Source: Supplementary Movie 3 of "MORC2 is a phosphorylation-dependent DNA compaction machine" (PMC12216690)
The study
The authors purify full-length human MORC2 from insect cells and study its structure, its ATP use and its interaction with DNA, comparing the wild-type protein with mutants and truncated versions.

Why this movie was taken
It is the wild-type MORC2 case in a single-molecule fluorescence assay; other movies show mutants and fragments. There are no cells. The assay uses 48.5-kbp λ-DNA carrying biotin at both ends, tethered to a PEG- and streptavidin-coated glass surface. The DNA is stained with Sytox Orange (white here; 561 nm HILO excitation), so brightness reports DNA; MORC2 itself is not labelled. In the methods, 50 nM MORC2 is flowed into the channel for up to 3 min while imaging. Single greyscale panel. The printed clock runs from 00:00 to 00:59, read as minutes:seconds, over 496 frames (about 0.12 s per frame if evenly spaced). When the protein arrives relative to 00:00 is not stated. Scale bar 1 µm.

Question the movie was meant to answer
Does the shape or the brightness distribution of a tethered DNA molecule change over time with wild-type MORC2, and if so, how and when?

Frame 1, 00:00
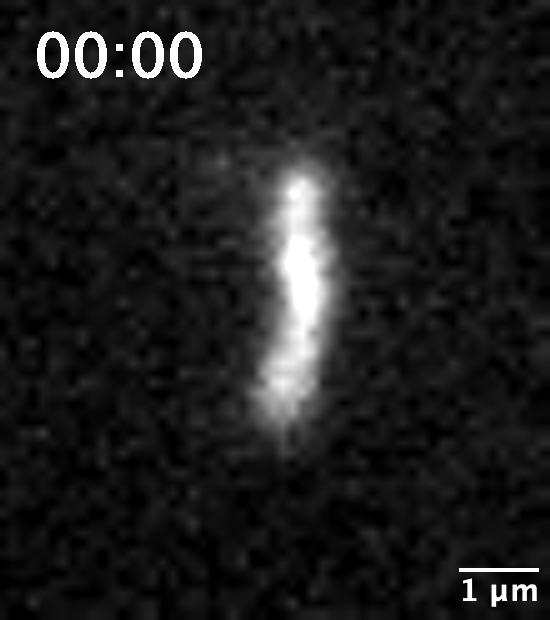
A single λ-DNA molecule, held to the glass at both ends by biotin–streptavidin, serves here as the substrate for MORC2. MORC2 is a GHKL-type ATPase that, in cells, works with the HUSH complex to silence genes and compact chromatin. Other work shows that ATP binding brings its N-terminal ATPase domains together into a dimer, and that its nematode relative MORC-1 compacts DNA by trapping loops. The assay asks whether wild-type human MORC2 can gather naked DNA without histones or partner proteins. MORC2 is unlabelled, so its action can be read only from where the Sytox-stained DNA goes.

The molecule is now extended but very slack. It spans about 3.3 µm, whereas 48.5 kbp has a contour length of roughly 16 µm, so each stretch of the image holds several-fold more DNA than a taut duplex would. That slack leaves distant segments free to meet, and a protein could bridge them or capture loops between them at little tension cost. The DNA bows gently and is densest near its middle, with a dimmer, more diffuse end below. Thermal fluctuation of a loose chain could produce this unevenness, but so could early MORC2 binding, since the arrival time is unknown. Whether the dense region persists and draws in DNA should help separate these.

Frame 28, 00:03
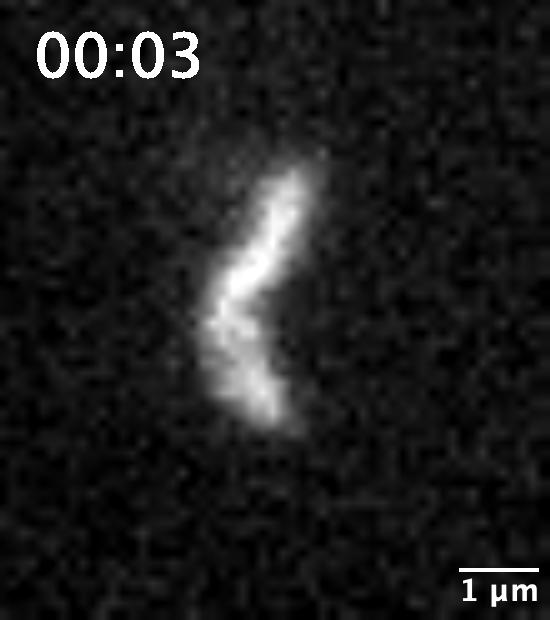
The DNA is still behaving as a loose, freely fluctuating polymer, with no sign that MORC2 has locked any of it together. The two tethered ends stay roughly in place while the middle swings about 1 µm from one side to the other, passing through straight, S-shaped and bowed forms. These shapes come and go within about half a second, as expected for Brownian motion of so slack a chain. Steady flow would push the bow one way, so the reversals argue against drag as the main cause.

The dense middle seen at the start did not persist: DNA thinned there, then gathered toward one end, then the other, then the centre, and is now spread along a bent chain. That favours thermal fluctuation over early MORC2 compaction for the initial unevenness, though motion in and out of focus may add to the flicker. MORC2 could still be absent, or bound too sparsely to hold segments together. A stable clamp or captured loop should instead leave a spot that survives these swings.

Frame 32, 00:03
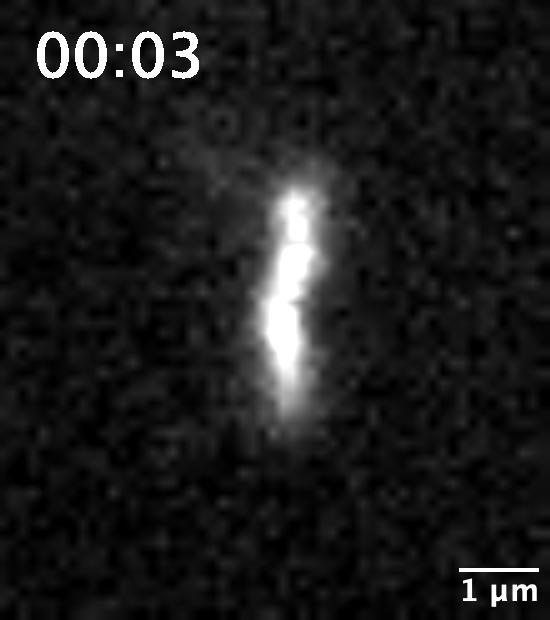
The DNA is still rearranging reversibly, and nothing yet shows MORC2 holding it in a compact state. Within about a tenth of a second the bowed chain straightens and much of its slack collects in a dense patch beside the lower tether. That patch stays put for roughly a quarter to a third of a second while the upper part changes shape. It then dissolves, leaving the DNA spread along a nearly straight chain that is densest through its middle, with the ends still about 3 µm apart.

A patch this brief fits a slack λ-DNA chain, whose internal relaxation in buffer typically takes tenths of a second. A short-lived MORC2 bridge that let go would look much the same, so early binding cannot be excluded. A lasting clamp or trapped loop is less likely, because it should have survived this redistribution. The molecule's summed Sytox signal does not rise as the chain brightens locally, so the brighter look comes from the same DNA lying in a narrower path.

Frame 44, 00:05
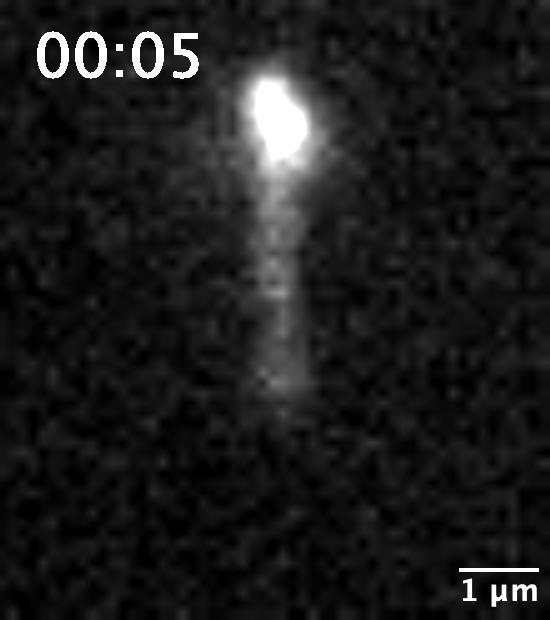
Most of the DNA's slack has been swept to the upper end and slightly past it, the first directional change so far. At first the chain kept fluctuating: a dense patch formed near the upper end, then spread back along a bent strand. Another patch then formed, and over roughly half a second it became a large, saturated mass and moved more than 1 µm outward. The rest thinned to a dim, straight strand, while the lower end barely moved, and the molecule now spans about 4.3 µm.

MORC2 bridging alone should draw DNA together, not push it beyond the former upper end. Hydrodynamic drag along the molecule is therefore more likely, carrying slack downstream past the tether, perhaps as flow begins to deliver the protein. MORC2 could still be stabilising the crowded mass, and tether slippage is possible. If flow alone holds the mass, it should spread again when drag eases; bridged or trapped DNA should stay clustered.

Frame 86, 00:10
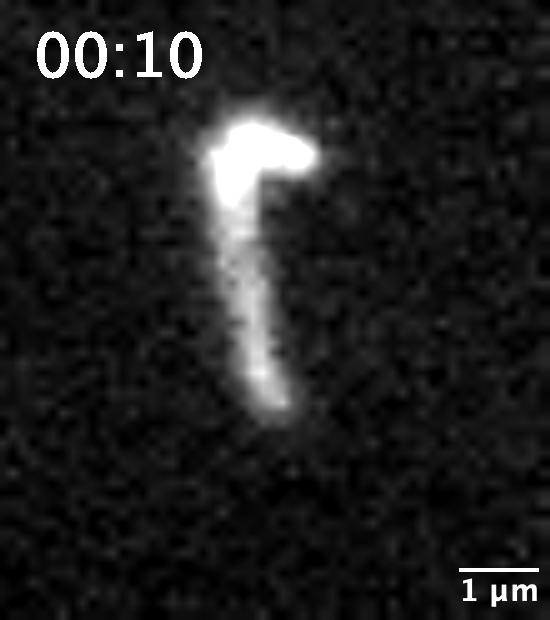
Most of the slack DNA now stays at the upper end, but as a fold that keeps opening and closing. Over about 5 s it alternates between a compact knot, a sideways bar and open hooks. Near 00:08, and again just before 00:10, the mass thins and a loop arches outward, the second time about as far as the excursion at 00:05, leaving a denser arm behind. It has now drawn back about 0.5 µm into a bent hook. Continued drag, carrying slack past the upper tether while thermal motion folds and unfolds it, explains this without MORC2 bridges, although a few could be present. In companion movies of the same assay, the MORC2 1–603 fragment and the N39A mutant, which is deficient in ATP binding (PMC13189624), are seen with DNA swept to one end in the same way, so the gathering alone does not report compaction.

The connecting strand remains extended and is now brighter, so some slack may have returned to it, although focus could contribute and saturation hides how much the mass contains. A faint, nearly stationary spot beside the mass sharpens by 00:08, then can no longer be separated from it. This could be DNA touching the glass or a separate fragment.

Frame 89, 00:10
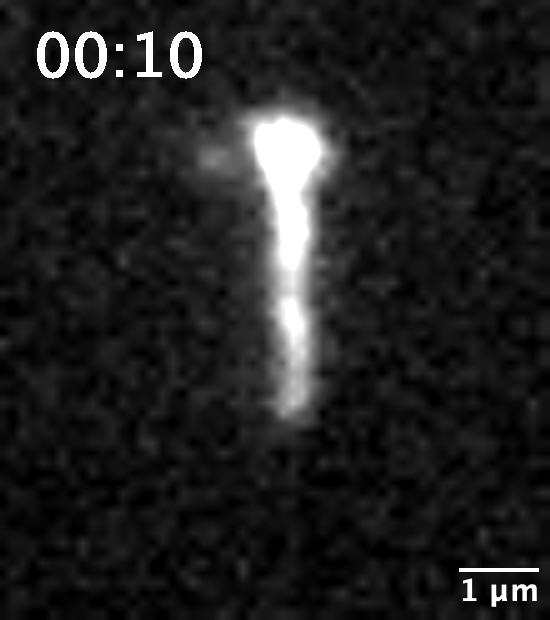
The DNA cluster at the upper end is still deformable, and some of its slack may be returning to the strand. Over about a third of a second the hook folds into a compact knot. The strand's junction with it swings about 0.6 µm sideways, while the hook's far side and the lower tether stay nearly in place. The hook was therefore probably a slack fold near the upper anchor rather than a rigid MORC2–DNA body. The overall span, about 3.7 µm, hardly changes, so the molecule is not being reeled in.

In the last step, about 0.12 s, the strand brightens sharply, most of all next to the knot. DNA flowing out of the knot would explain this, but the chain moving into focus could too, and saturation hides any loss from the knot. If MORC2 is bridging here, its contacts must be sparse or exchanging.

The faint neighbouring spot reappears, separate, as the DNA swings away, so it is not holding the cluster; sticking elsewhere remains possible.

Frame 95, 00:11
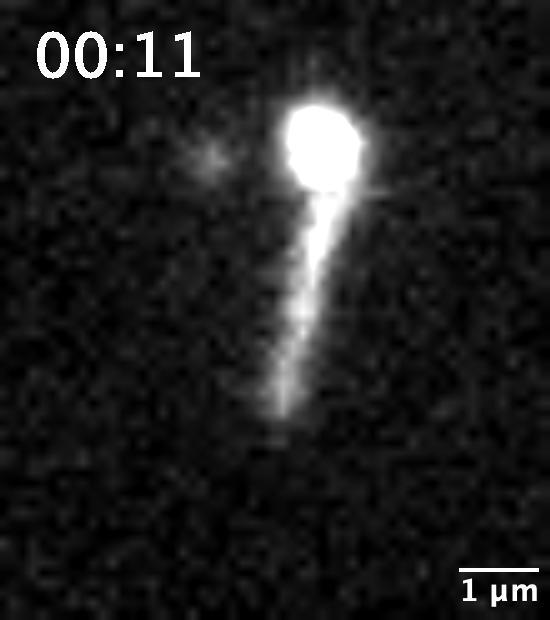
The gathered DNA keeps a rounded, closed form for about 0.7 s, which makes it look more cohesive, but this is too brief to show that MORC2 has locked it. It ranges sideways by roughly 0.4–0.5 µm and changes between angular, oval and nearly round outlines without spreading back along the strand. The lower tether and overall span change little. Drag pressing slack against the upper anchor would give a rounded fold like this; internal MORC2 bridges would too, provided their contacts are loose enough to let the outline change. Most of the gathered DNA is probably not stuck to the glass, although the upper anchor may still restrain it.

The connecting strand dims and broadens, most of all near the knot, then sharpens and brightens again within about a quarter of a second. Changes this quick could be slack passing between knot and strand, or the chain moving through focus. Saturation hides any real growth of the knot.

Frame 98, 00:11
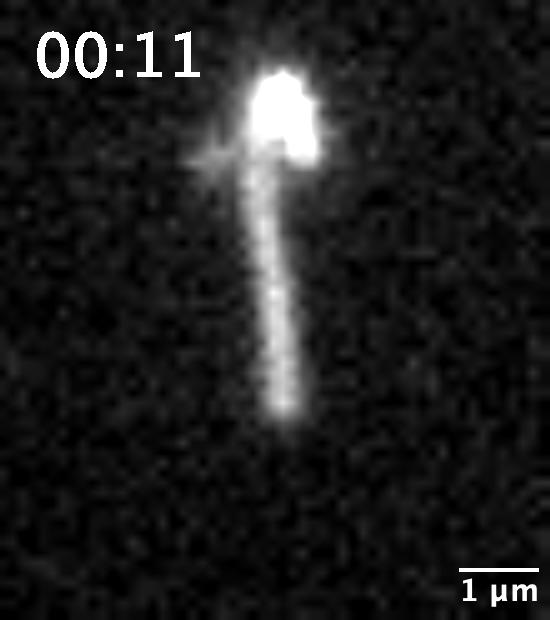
The gathered DNA stays together but opens back into a hook, so it is best read as a gathered, flexible fold of slack. Over about a third of a second it shifts roughly 0.6 µm, outward and to one side. The strand's junction swings about 1 µm, leaving a short dense arm on the other side, while the lower tether barely moves. That arm may be DNA doubling back toward the upper anchor, which would let the fold swing past it.

On the way, a dense segment appears on the strand just below the knot and is gone one frame later, when the junction looks forked. Slack could be passing between knot and strand, with the fork being a brief loop or a strand sweeping sideways during exposure. Drag on a slack loop explains the outward shift, while sparse or exchanging MORC2 bridges remain possible. Saturation still hides whether the knot gains DNA.

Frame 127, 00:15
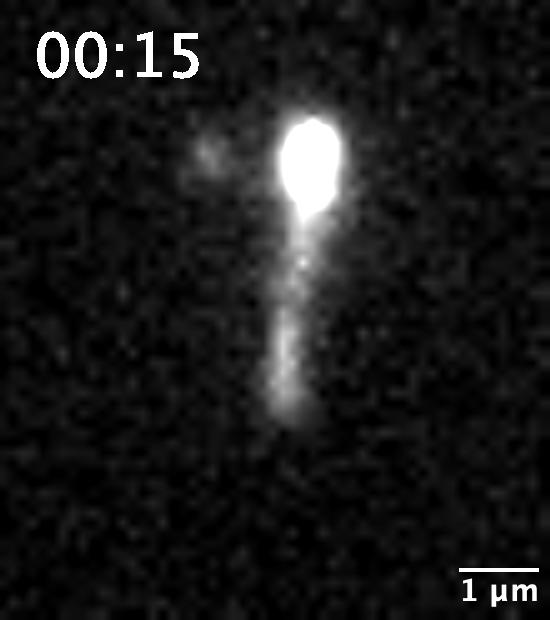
The slack DNA keeps switching between a hook open over the upper anchor and a closed knot, and no form lasts. The hook first widens, then draws inward, and just before 00:13 a dense, tapering funnel fills the strand below a smaller-looking knot. About a quarter of a second later a full hook has reopened, and within another half second or so it has closed to a round knot above a dim strand. By 00:14 it has opened and closed once more. The DNA then swings sideways into a bar and contracts to an oval. The funnel suggests slack passing from knot to strand. The summed signal of strand and knot rises at that moment instead of staying constant, however, so focus or out-of-plane motion also contributes, and saturation hides any loss from the knot.

The outer edge now lies about 0.6 µm further in, but it has swung in and out several times here, so this inward position carries little weight. Drag on a fluctuating loop accounts for the cycle. MORC2 contacts may be present, but none holds the fold closed, and the strand shows no steady loss that would mark net capture.

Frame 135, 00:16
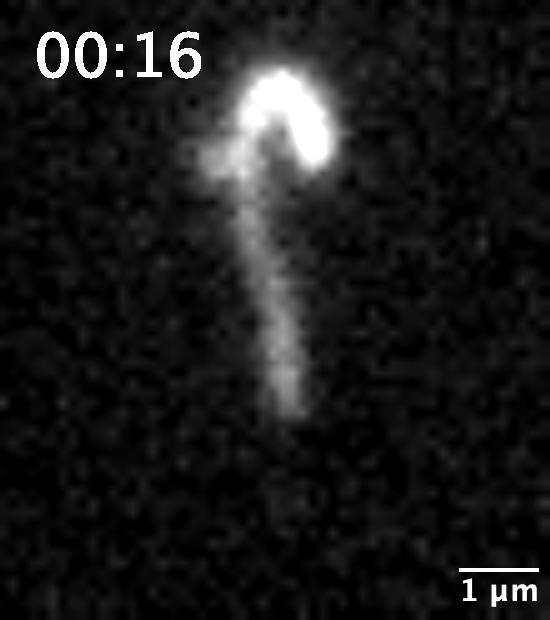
The gathered DNA unfolds again, which makes it look more like a slack loop bent over the upper anchor than a compacted body. It first rounds up into a knot for several frames, then opens within a single frame (about 0.12 s), passes through a tilted bar and becomes a clear hook. The hook's dense free end returns to nearly the same place each time, about 3.2 µm from the lower tether and close to the original span, so it probably marks the upper anchor. From there the loop arches roughly 1.2 µm outward before joining the strand.

MORC2 bridging would not by itself hold slack outside both anchors, so drag from flow probably does. The arm at the anchor remains dense throughout, so a small MORC2-bridged core could persist there, but so could overlapping loops below the resolution limit. The strand brightens, fades and partly recovers, showing no lasting capture.

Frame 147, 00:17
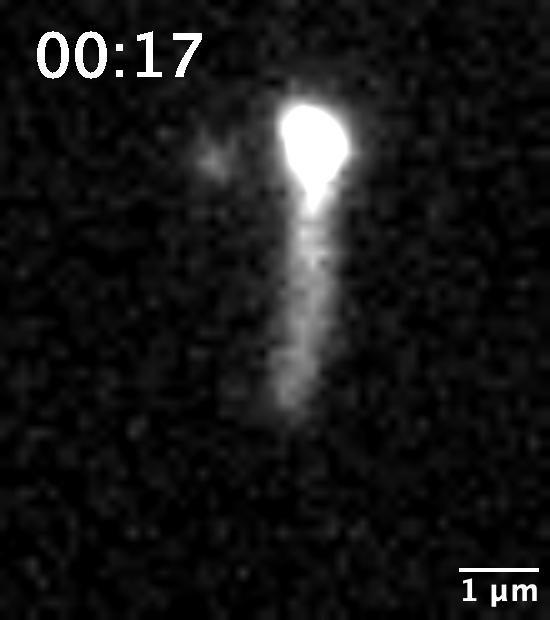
The slack loop closes over the upper anchor, but the DNA's repeated reshaping still argues against a firmly locked MORC2 complex. The hook collapses into a knot, and about a quarter of a second later a dense funnel extends into the strand. The knot then reopens as a tilted bar while the strand dims, so slack is probably still passing between the two, though focus may add to the contrast. The bar's inner end returns to where the hook's free end lay, supporting that spot as the anchor.

Over the last half second or so, the gathered DNA stays compact near that anchor, as an oval, a round knot and then a teardrop. Its outer edge ends about 0.5 µm further in. Weaker drag or elastic recoil of the slack could draw it back, as could new MORC2 bridges. Earlier knots of similar duration reopened, so this one is not yet evidence of lasting compaction. The faint neighbouring spot remains in place and separate, so it is not holding the DNA.

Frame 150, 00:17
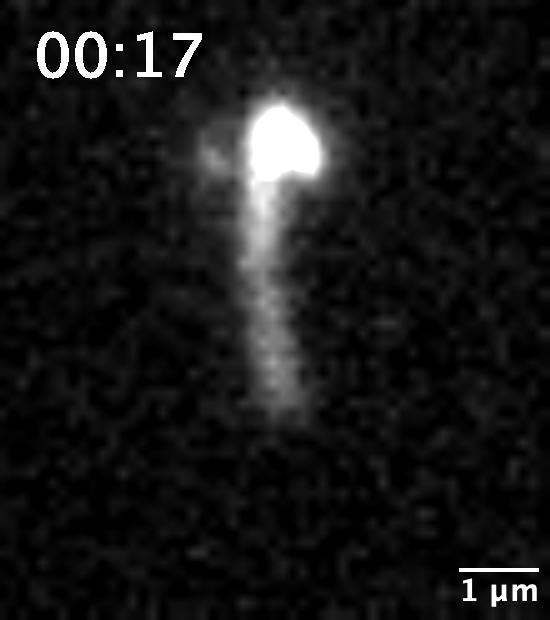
The latest knot has reopened within about a third of a second, so it was another passing conformation of slack DNA rather than the start of lasting MORC2 compaction. It shrinks to a small oval, spreads into a tilted bar, then folds into a tight hook. The strand's junction swings about 0.7 µm sideways while the lower tether stays put. The hook's short free arm again ends roughly 3 µm from that tether, consistent with the proposed upper anchor, although the loop now arches less far beyond it.

When the knot shrinks, the adjoining strand dims too. DNA simply passing from one to the other should brighten the strand, so motion out of focus probably contributes, and the strand's later brightening is weak evidence of release. The gathered DNA still never spreads fully along the strand. A few exchanging MORC2 bridges could hold a core, but continuing drag remains sufficient.

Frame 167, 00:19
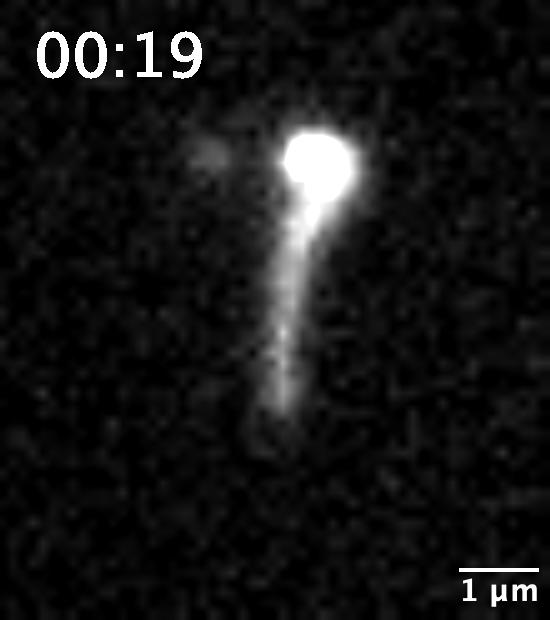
The gathered DNA is mostly a compact knot close to the proposed upper anchor over these 2 s, but it still opens and swings outward, so MORC2 has not locked it. Near the end of 00:18 it opens into a small tilted bar with diffuse DNA spreading toward the faint neighbouring spot while the strand dims. One frame later it is a tight hook, reaching about 0.25 µm further out than the hook at 00:17, and a frame after that it is a teardrop. It stretches outward once more before ending as a round knot. The haze was probably a loose loop sweeping sideways.

The knot's outer edge ends about 0.35 µm further in, its centre roughly 3.1 µm from the lower tether. Because the loop reached well past the anchor moments before, this is one phase of the fluctuation and does not show weaker drag or new MORC2 bridges. The dense funnel into the strand shows that the fold remains loose. Saturation hides any growth.

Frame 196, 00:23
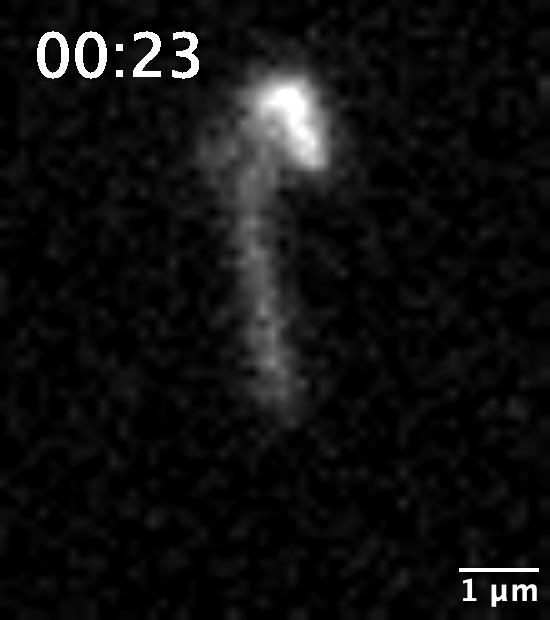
The slack DNA goes on folding and unfolding at the upper anchor, while the whole Sytox signal fades around it. By 00:20 the gathered DNA stretches into a bar reaching about 0.8 µm further out. It draws back to a tilted body or oval near the anchor, with a dimmer cap stretching outward at times (00:21, 00:22), and finally reopens as a full hook. The arm's free end lies about 3.1 µm from the lower tether, where earlier hooks ended, and the loop arches roughly 1 µm beyond it.

This hook is dim enough to show its internal layout. The DNA is spread along the arm and around the bend, with no single dense core at the anchor, which weakens the idea of a persistent MORC2-bridged core there. The dimming is not mainly focus: since about 00:12 the strand and neighbouring spot have each lost roughly half their signal and the background more than half, yet the strand is no wider. Less dye in the arriving solution, bleaching, or protein displacing Sytox could cause this, so brightness cannot be compared with earlier moments as an amount of DNA. Drag holding a slack, fluctuating loop remains sufficient; sparse, exchanging MORC2 contacts are still possible.

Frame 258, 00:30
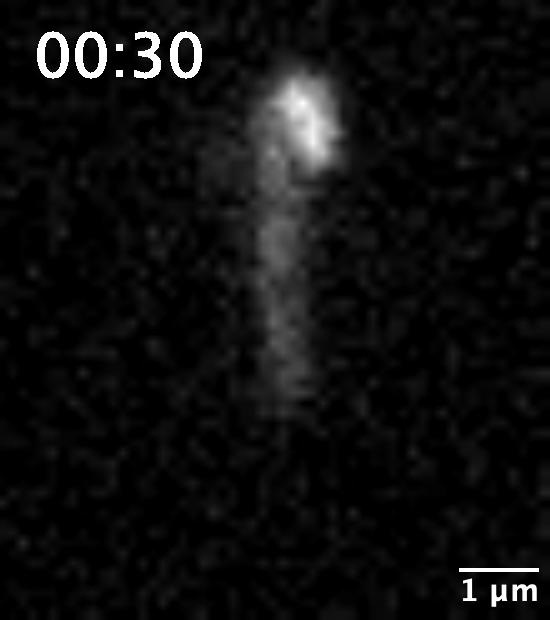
The gathered DNA again closes into a knot at the proposed upper anchor and reopens as a hook, so these 7 s bring no lasting compaction by MORC2. At 00:24 it passes from a knot to a wide arch and back. From 00:25 to 00:29 it is mostly a compact knot, short bar or oval about 3.1 µm from the lower tether, where the hook's arm ends. By 00:30 the loop reaches roughly 1 µm beyond that point again, and the arm's end and overall span nearly match those at 00:23.

The strand bends sideways at 00:25 and then straightens, so it keeps some slack and is not being reeled in. Drag with thermal folding is enough to explain this alternation: in a companion movie, DNA with the ATP-binding-deficient N39A mutant (PMC13189624) switches between knots and hooks at one end for over a minute without condensing. Exchanging MORC2 bridges could still be present here. The general fading of the Sytox signal levels off by about 00:27, with the molecule at a little over half its starting signal, so the dim, uncored hook reflects weaker staining or illumination, with focus perhaps adding blur.

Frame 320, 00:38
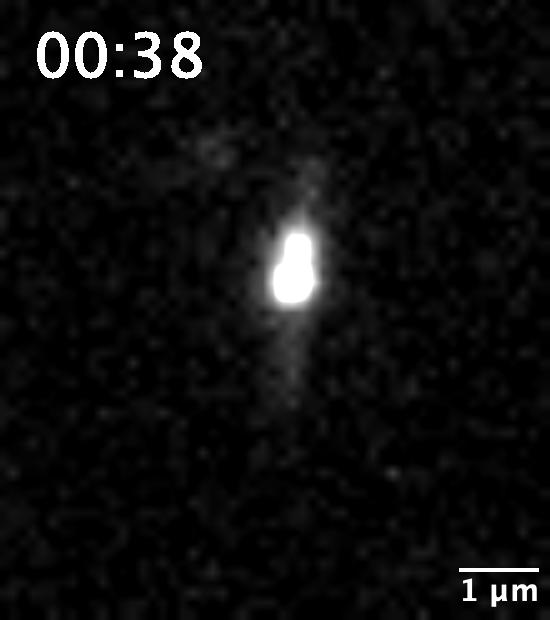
The DNA has stopped swinging as a slack loop and is condensing into compact foci between its tethers, the clearest sign yet of MORC2 compaction. The loop persists at the upper end through 00:32. Within the next second the slack comes back between the tethers: two dense spots appear about 0.6 µm apart near the upper anchor, and most of the brightness then shifts to one more than 1 µm along the strand. By 00:34 a single large focus sits near mid-molecule, with diffuse DNA above it. From 00:35 that diffuse DNA gathers into a smaller focus, which closes from about 0.9 to 0.5 µm until, by 00:38, the two touch and are hard to resolve.

The flanking strands fade while the ends stay about 3 µm apart, so slack is being gathered, not tethers pulled in. The general fading of the stain had already levelled off and the neighbouring spot remains visible, so staining or focus alone cannot explain this. Weaker flow could return the slack, but free DNA should then spread out, as it does in a companion movie with the MORC2 1–603 fragment. MORC2 probably bridges segments or traps loops, and its clusters then draw together. Surface sticking remains possible, though less likely given that the foci move.

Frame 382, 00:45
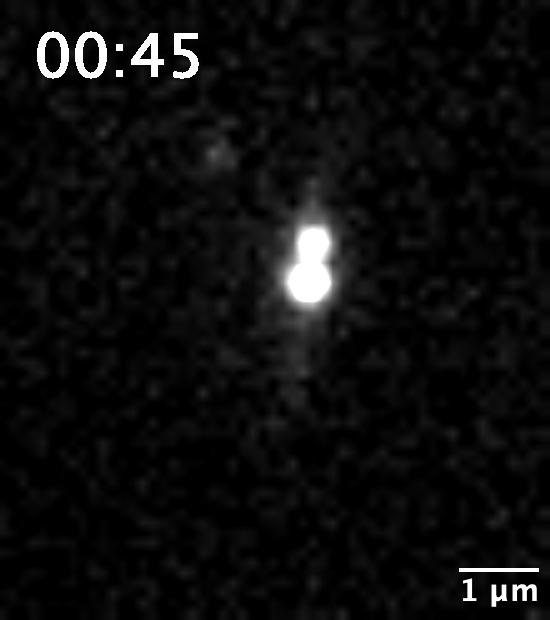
The DNA has settled into a stable compacted state: two dense clusters sit side by side at mid-molecule through these 7 s, with no reopening into hooks or loops. Earlier knots came apart within a second or so, so this persistence strongly favours MORC2 bridges or trapped loops over thermal gathering or fluctuating drag.

A smaller upper cluster and a larger lower one keep their centres about 0.5 µm apart, and the neck between them is clear at 00:40 and again at 00:44–00:45. Their contacts are therefore probably too long-lived for the clusters to flow together quickly, as liquid droplets would.

The pair moves sideways by no more than about 0.2 µm. The flanking strands remain faint and fairly straight. Scaled to the molecule's total signal just before it condensed, they are no brighter per micrometre than one extended duplex, so capture has probably used up most of the slack. Residual tension would then damp motion, keep the pair aligned with the tethers and resist fusion. Attachment to the glass could also still the clusters, and saturation hides any further DNA uptake.

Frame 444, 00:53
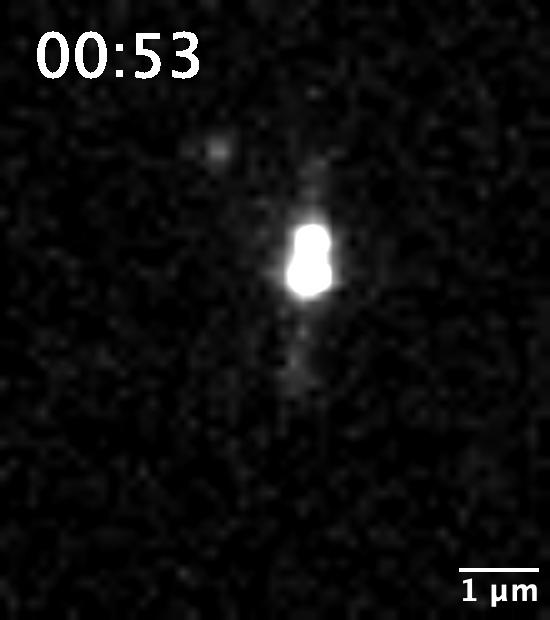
The compacted DNA holds its state through these 8 s: the smaller upper and larger lower clusters stay paired at mid-molecule, with no reopening and no new foci. This arrangement has now lasted about 15 s, far longer than a slack λ-DNA chain needs to relax, which strengthens the case for MORC2 bridges or trapped loops. Individual MORC2 molecules could still exchange while many contacts together keep the clusters closed; unlabelled protein cannot show this.

The clusters begin to close on each other. Their neck fills slowly and unevenly, is clear again at 00:50, and is shallowest at 00:53, when the centres lie a little over 0.4 µm apart instead of 0.5 µm. The step is small, but it fits slow further compaction or the start of coalescence. The faint strands still reach both tether regions, about 3 µm apart, so the DNA appears unbroken and little slack seems left to capture. Saturation hides slow uptake, and sticking to the glass could contribute to the stillness.

